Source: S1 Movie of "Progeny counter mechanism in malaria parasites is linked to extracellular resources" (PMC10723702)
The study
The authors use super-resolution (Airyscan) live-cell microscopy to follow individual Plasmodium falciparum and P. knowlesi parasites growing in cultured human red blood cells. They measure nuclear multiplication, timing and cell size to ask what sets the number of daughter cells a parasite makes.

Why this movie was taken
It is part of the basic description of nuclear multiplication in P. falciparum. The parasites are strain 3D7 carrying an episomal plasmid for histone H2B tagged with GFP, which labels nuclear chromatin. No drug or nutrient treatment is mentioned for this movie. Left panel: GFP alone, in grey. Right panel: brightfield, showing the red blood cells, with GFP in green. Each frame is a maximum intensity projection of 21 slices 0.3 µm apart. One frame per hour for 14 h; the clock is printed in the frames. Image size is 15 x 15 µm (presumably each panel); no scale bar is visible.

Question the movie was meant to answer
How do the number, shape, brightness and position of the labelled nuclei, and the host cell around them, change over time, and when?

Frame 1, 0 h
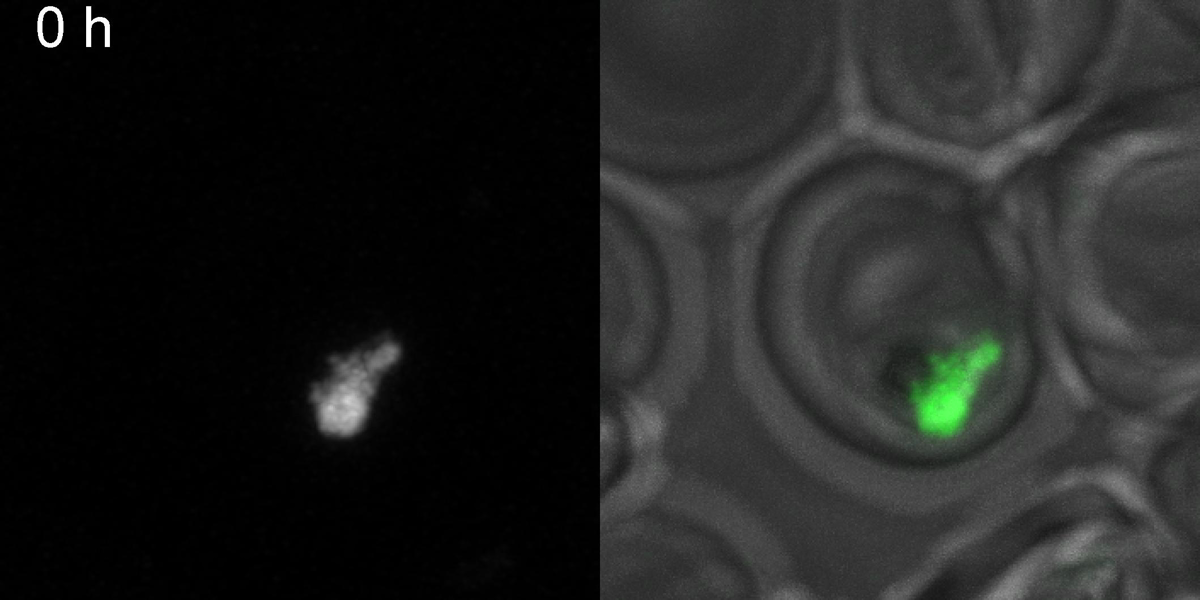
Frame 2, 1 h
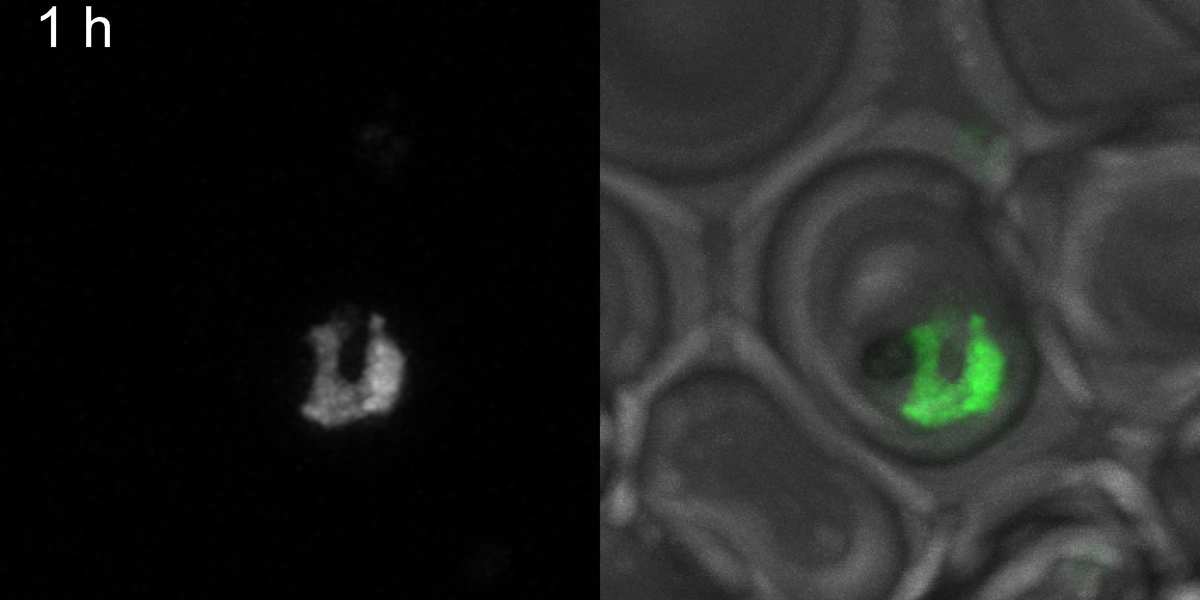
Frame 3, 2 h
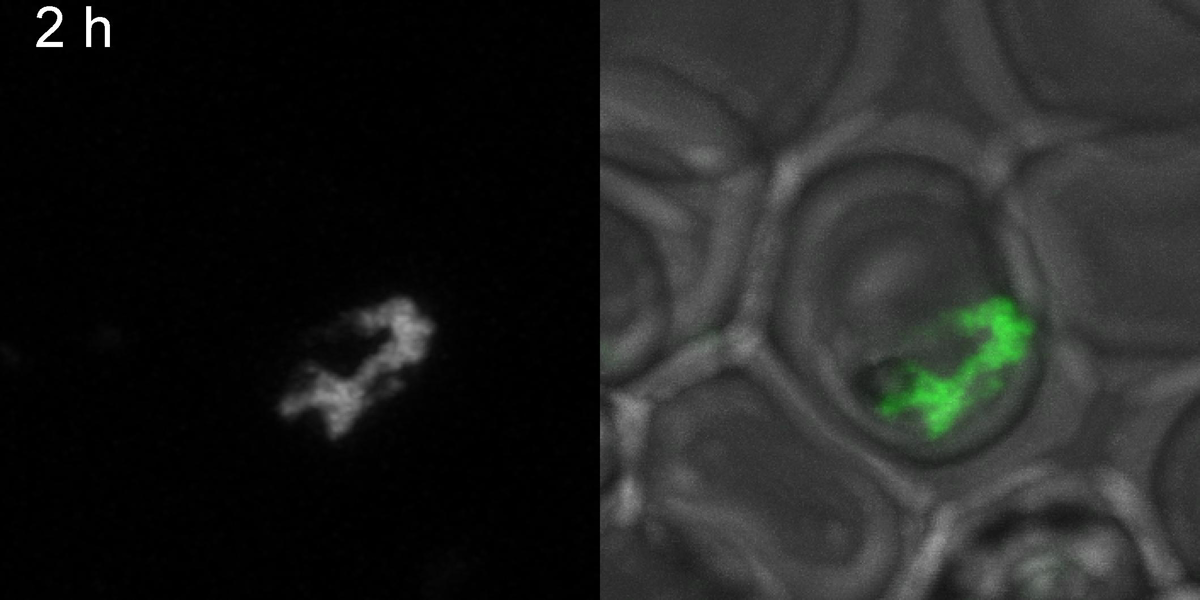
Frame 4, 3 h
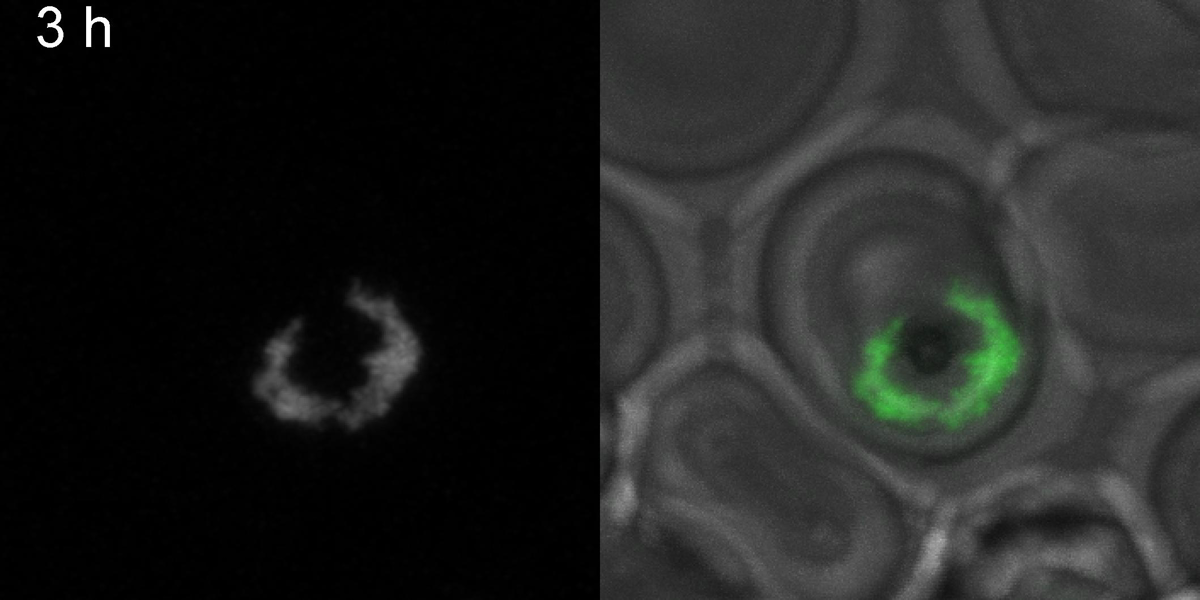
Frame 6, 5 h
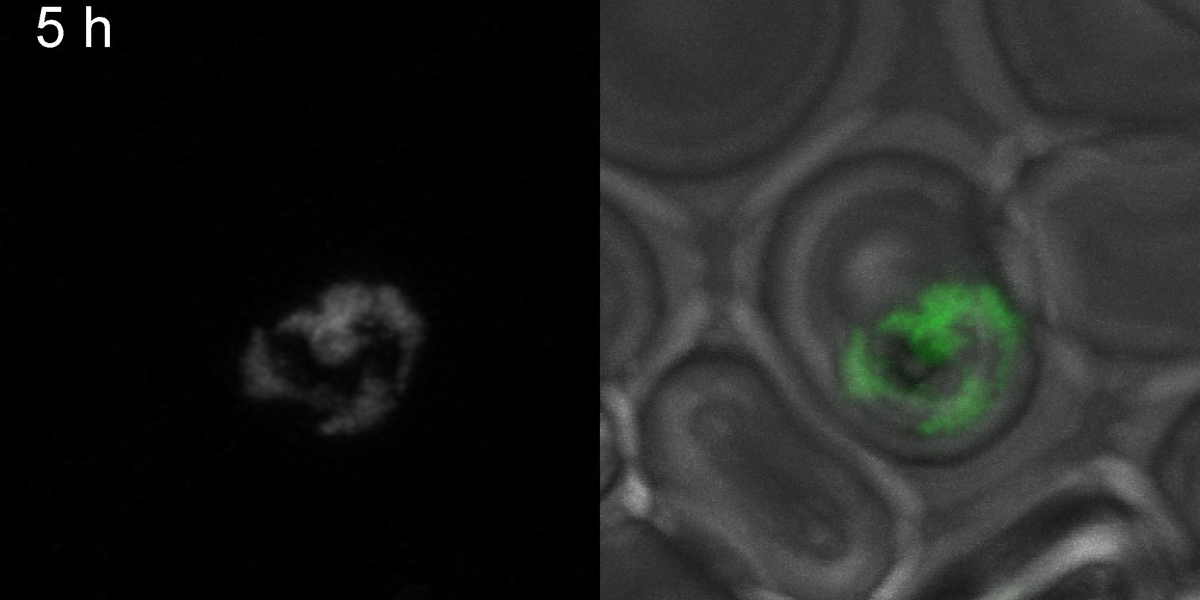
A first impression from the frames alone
Chromatin stays stretched and ragged for most of schizogony, then resolves into discrete rounded nuclei only at 11-12 h. Seen: the signal is a U, a band, arcs and broad ragged lobes from 1 to 10 h, then knobs at 11 h and about 15-20 rounded bodies at 12 h. Known: dividing P. falciparum nuclei can be irregular, and become smoother during segmentation. Inference: early nuclei may be soft sheets pressed between the digestive vacuole and the parasite surface, and a late, nearly collective rounding may make them countable. If so, the apparent jump in number partly reflects a change in nuclear mechanics or compaction and not only division. Overlap in the projection and some unbound tag in the cytoplasm are the main alternatives.

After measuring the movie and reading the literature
Malaria nuclei look ragged until they pack
In one malaria parasite filmed hourly, the labelled DNA forms irregular arcs and merged lobes for most of its multiplication and shows many small rounded nuclei only at 11-12 h, a late change that the authors and earlier electron microscopy already describe as reorganisation and condensation of nuclei.

A malaria parasite multiplies its nuclei in one shared cytoplasm before cutting out daughter cells. The first reader saw labelled chromatin that stays ragged for most of this time and becomes rounded bodies only at 11-12 h. By eye that holds, in one cell: U, band, arcs round the haemozoin, lobes, near-continuous ring, knobs, rounded bodies. Solidity falls to 0.59 at 3 h and is robust to threshold. Nothing is saturated, and summed GFP does not decline while area grows about fivefold.

The late 'collective rounding' is not measurable here. Single nuclei cannot be segmented, no envelope marker exists, and the proxies disagree: peaks rise gradually with a step at 10-11 h, while solidity and interior contrast do not improve at 12 h. The 15% area drop at 11-12 h is the largest in this cell, but similar hourly drops occur in the other movies.

Early irregularity is real in this cell. The authors' own figure prints it with first division at clock 3 h, so the U at 1 h is one nucleus and overlap cannot explain it. Free tag is unlikely, the surround being 4-6% of the chromatin signal. But it is not general: the other printed P. falciparum H2B-GFP cell shows two compact nuclei at first division, hence 1 of 2. Of two nucleoplasmic-marker cells, one stays smooth before division and one is intermittently crescent-shaped or elongated. Envelope staining elsewhere shows hemispindle nuclei as largely spherical with protrusions. 'Soft sheets' and altered mechanics remain untested.

Later, crowding matters. Simulated round nuclei at 12-20 per cell merge in projection to about the movie's solidity, though with clearer round contours than at 9-10 h. Tubulin foci are already many 4 h after the first spindle in one cell, consistent with division preceding countability.

The late change is known. The paper reports hard-to-separate middle stages and mean nuclear volume falling from 4.7 to 0.9 cubic micrometres. The rebuttal says 'reorganization and condensation of nuclei makes reliable counting possible again'. Volume electron microscopy describes jagged, uncompacted nuclei becoming smoother during segmentation. Final daughter numbers were counted at the end in 3D, so they are not undermined.

Late discrete bodies appear in 3 of 3 other movies opened; the strong early arc in 0 of 3. What is left as possibly new is one cell's spreading of chromatin round the vacuole before first division: a weak lead. A dual chromatin and envelope label in 3D at 5 min would settle it.

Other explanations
(1) Crowding and projection of round nuclei as main cause at 7-11 h: about 35%; for it the simulation and the authors' remark on crowding; it fails at 1-2 h with one nucleus. (2) Free tag in cytoplasm: about 5%; against it the dark surround. (3) H2B lights irregular chromatin inside a rounder envelope: about 30% as contributor. Hemispindle nuclei have largely spherical envelopes with protrusions, and dividing ones are pinched or dumbbell-shaped. The nucleoplasmic marker before division has solidity 0.96-0.99 in S4, but falls to 0.87 and 0.80 in two frames of S5. (4) Motion during the stack or light stress in this cell: about 15%; shapes change every hour and the Fig 4A cell looks compact, but this cell reached egress. (5) Soft nuclei pressed by the vacuole and rounding collectively: about 15%; arcs hug the haemozoin, but there is no mechanical readout and the rise in peaks is gradual.

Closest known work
Nearest: PMC7302870 (opened by passages), volume EM of P. falciparum: nuclei 'uncompacted' and 'jagged' at early segmentation, smoother by mid-segmentation. Same jagged-to-smooth change; differs in being fixed and from segmentation on. PMC8620465 (passages): nuclear envelope largely spherical with protrusions, pinched or dumbbell by spindle state; argues against sheets. PMC10723702 (source): compaction and difficulty of counting. PMC8473725 (passages): dynamic hemispindles before first division and a chromatin-free compartment. PMC10727503 (passages): nuclei anchored to the plasma membrane in mitosis; no shape series found. PMC12306155 (passages): review; no lamins, deformability after SUN loss. PMC13408688 (passages): live S-phase tracking; nothing on shape found. PMC11980560 (abstract opening only). Left as new: only the live spreading of one nucleus's chromatin into an arc before first division, in one cell.

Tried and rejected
Cytoplasmic tag (dark surround). Saturation (none) and bleaching as the cause of dimming (sum does not fall). Projection of round nuclei as the whole explanation (fails for one nucleus, adequate for late solidity). Absolute counts from peaks (false peaks at low number). Interior contrast and solidity as measures of late rounding (neither changes in the expected way). Area drop at 11-12 h as proof of compaction (comparable drops elsewhere). A first simulation failed on placement and was replaced.

